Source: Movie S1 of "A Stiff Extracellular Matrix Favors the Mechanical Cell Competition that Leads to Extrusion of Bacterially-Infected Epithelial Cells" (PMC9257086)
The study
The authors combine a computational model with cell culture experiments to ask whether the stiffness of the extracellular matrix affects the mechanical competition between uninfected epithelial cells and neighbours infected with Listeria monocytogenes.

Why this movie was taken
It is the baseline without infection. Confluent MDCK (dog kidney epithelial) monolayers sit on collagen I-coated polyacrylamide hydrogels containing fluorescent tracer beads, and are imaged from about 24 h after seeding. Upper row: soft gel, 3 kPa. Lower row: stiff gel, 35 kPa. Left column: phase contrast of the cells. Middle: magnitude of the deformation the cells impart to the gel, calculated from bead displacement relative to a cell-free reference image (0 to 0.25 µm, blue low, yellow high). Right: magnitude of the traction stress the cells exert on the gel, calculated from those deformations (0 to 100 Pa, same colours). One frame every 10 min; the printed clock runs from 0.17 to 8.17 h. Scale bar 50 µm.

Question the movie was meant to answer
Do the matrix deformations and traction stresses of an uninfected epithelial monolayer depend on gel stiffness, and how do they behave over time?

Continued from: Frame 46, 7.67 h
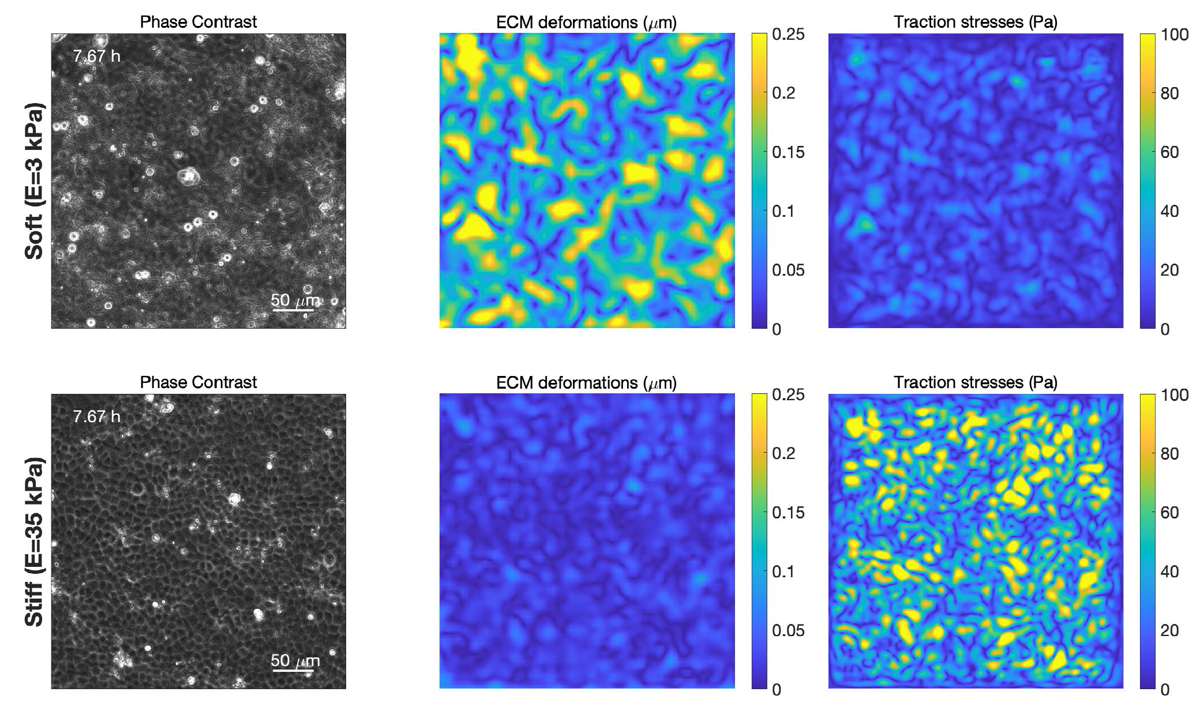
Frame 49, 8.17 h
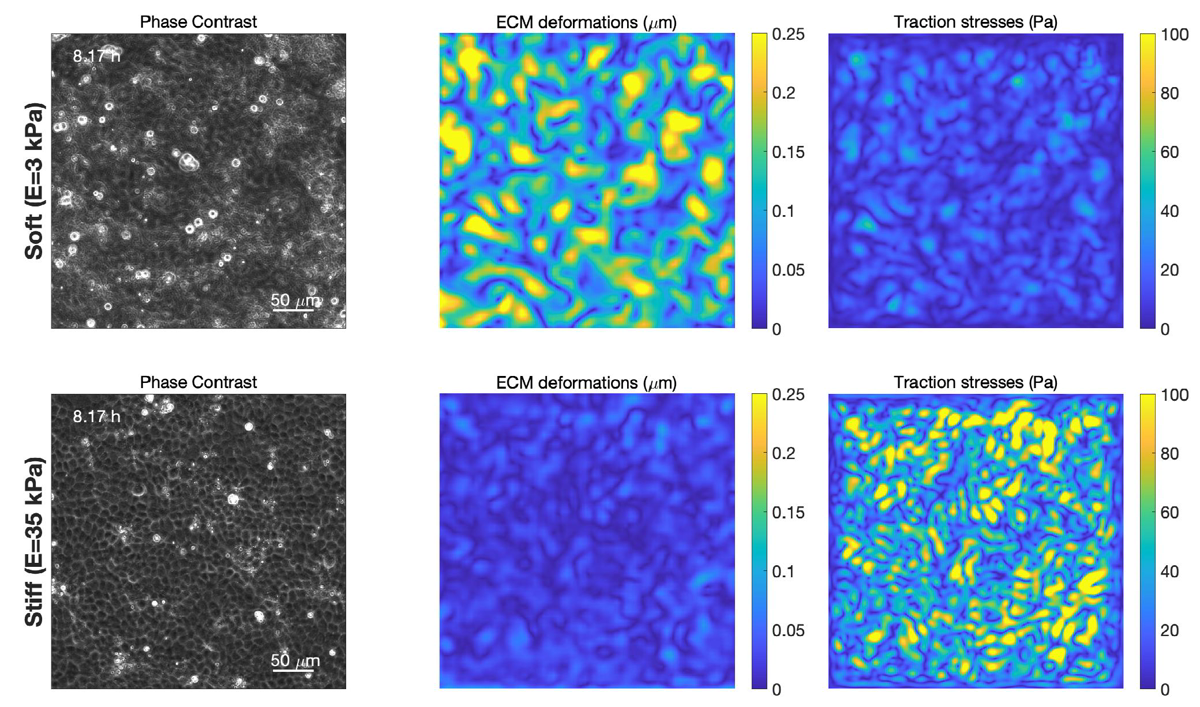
Both sheets reach the end of the recording still relocating their pull, with the gel contrast intact. On the stiff gel, cells hold the cluster right of centre until 7.83 h, then break it into streaks as its underlying deformation fades. At 8.00 h foci strengthen widely, most in the lower right: mean traction rises about 14% above its usual level, the highest of the recording, and part of the rise remains at 8.17 h as foci gather at the upper right. Whether this begins a real increase or is a brief pulse or tracking error cannot be told from two frames. On the soft gel, cells enlarge patches at the left margin and right side and shorten the diagonal streak. The mid-left site that pulled for hours is quiet by 8.17 h, while its newer neighbour holds about 50–55 Pa. The large clump slides roughly 15–20 µm over intact packing, again fitting shed cells.

Stiff-gel cells are still being expelled: near the top, borders converge at 7.83–8.00 h and a bright body sits at their centre at 8.17 h, with no gap.

Over eight hours, uninfected cells strain soft matrix more but apparently exert more traction on stiff matrix, probably by reinforcing adhesions and contractility. Local forces fluctuate around a roughly steady state, though tracking noise may inflate stiff-gel traction and its flicker.

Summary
Each MDCK sheet is a closed contractile layer. In epithelia generally, actomyosin tension passes between cells at junctions, and integrins transmit the unbalanced part to the matrix. From 0.17 to 8.17 h both sheets stay packed and gap-free while continually relocating their pull. On 3 kPa, cells displace the gel by about 0.1 µm on average and over 0.25 µm in patches about two cells wide, with traction mostly 5–20 Pa. Mean deformation eases by about a tenth in the first two hours, mainly at the left margin, stays low to about 4 h, then recovers. Some sites last hours: the upper-left streak faded by 3.33 h and later returned, and one mid-left spot pulled at 40–75 Pa until about 7 h. On 35 kPa, deformation stays mostly below 0.05 µm, but cell-sized foci near or above 100 Pa form and break up within tens of minutes. Mean traction stays near 40 Pa until a rise in the last two frames. Meanwhile both sheets expel single cells and close beneath them. Cells probably rebalance contractility and adhesion locally around a roughly steady state.

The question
Yes for this pair of fields: soft-gel cells deform the matrix more, while stiff-gel cells exert higher calculated traction, in every frame. For a twelvefold rise in stiffness, mean deformation falls about fivefold and mean traction rises almost fourfold (about 11 to 40 Pa, slightly underestimated because the scale saturates). Cells therefore keep neither deformation nor force constant; the product of the two, a crude index of mechanical work, differs only about 1.5-fold. Endothelial monolayers on 3 and 35 kPa gels also deform stiff gels less, pull harder on them and spend similar strain energy [PMC6890669]. Both quantities fluctuate locally; slow sheet-wide changes stay within roughly 10–15%. The movie answers only partly: it shows one field per stiffness. Stiff-gel displacements are small, so the same tracking error produces about twelve times more false traction there; the size of the traction difference and its flicker are uncertain.

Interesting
First, cells leave both sheets. Repeatedly, borders brighten and converge or a cell turns granular, then within 10–30 min a bright body rises at that spot and stays for hours while packing stays closed (stiff gel 1.83–2.17, 4.83–5.17, 6.67–7.00 and 7.83–8.17 h; soft gel 3.83–4.00 and 6.00–6.33 h). I am confident that this is mostly extrusion, less so that every body is one. Bodies increase from about 30 to nearly 70 on soft and from about 10 to over 30 on stiff, so one pair of fields cannot show whether stiffness sets the rate. Caspase and nuclear reporters with z-stacks and replicates would tell.

Second, extrusion leaves little trace in traction here. Averaged over newly appearing bodies, traction around them stays within about 10% of the sheet mean, whereas laser-induced MDCK extrusions raised it above that at random sites [PMC7810754]. One exception may be the stiff-gel rosette at 5.67 h, around the spot where a cell left by 7.00 h; my confidence in a link is low. Mapping force direction at shorter intervals, with labelled actin, would test it.

Third, pulling sites can be long-lived. On the soft gel, the mid-left spot gave way after 6–7 h as another about 50 µm away took over; on the stiff gel, pulling recurs at the upper right. Groups of cells may cycle in contractility; I am moderately confident in the sites, less so in the mechanism. Myosin and paxillin reporters, blebbistatin and cell-free noise controls would help.

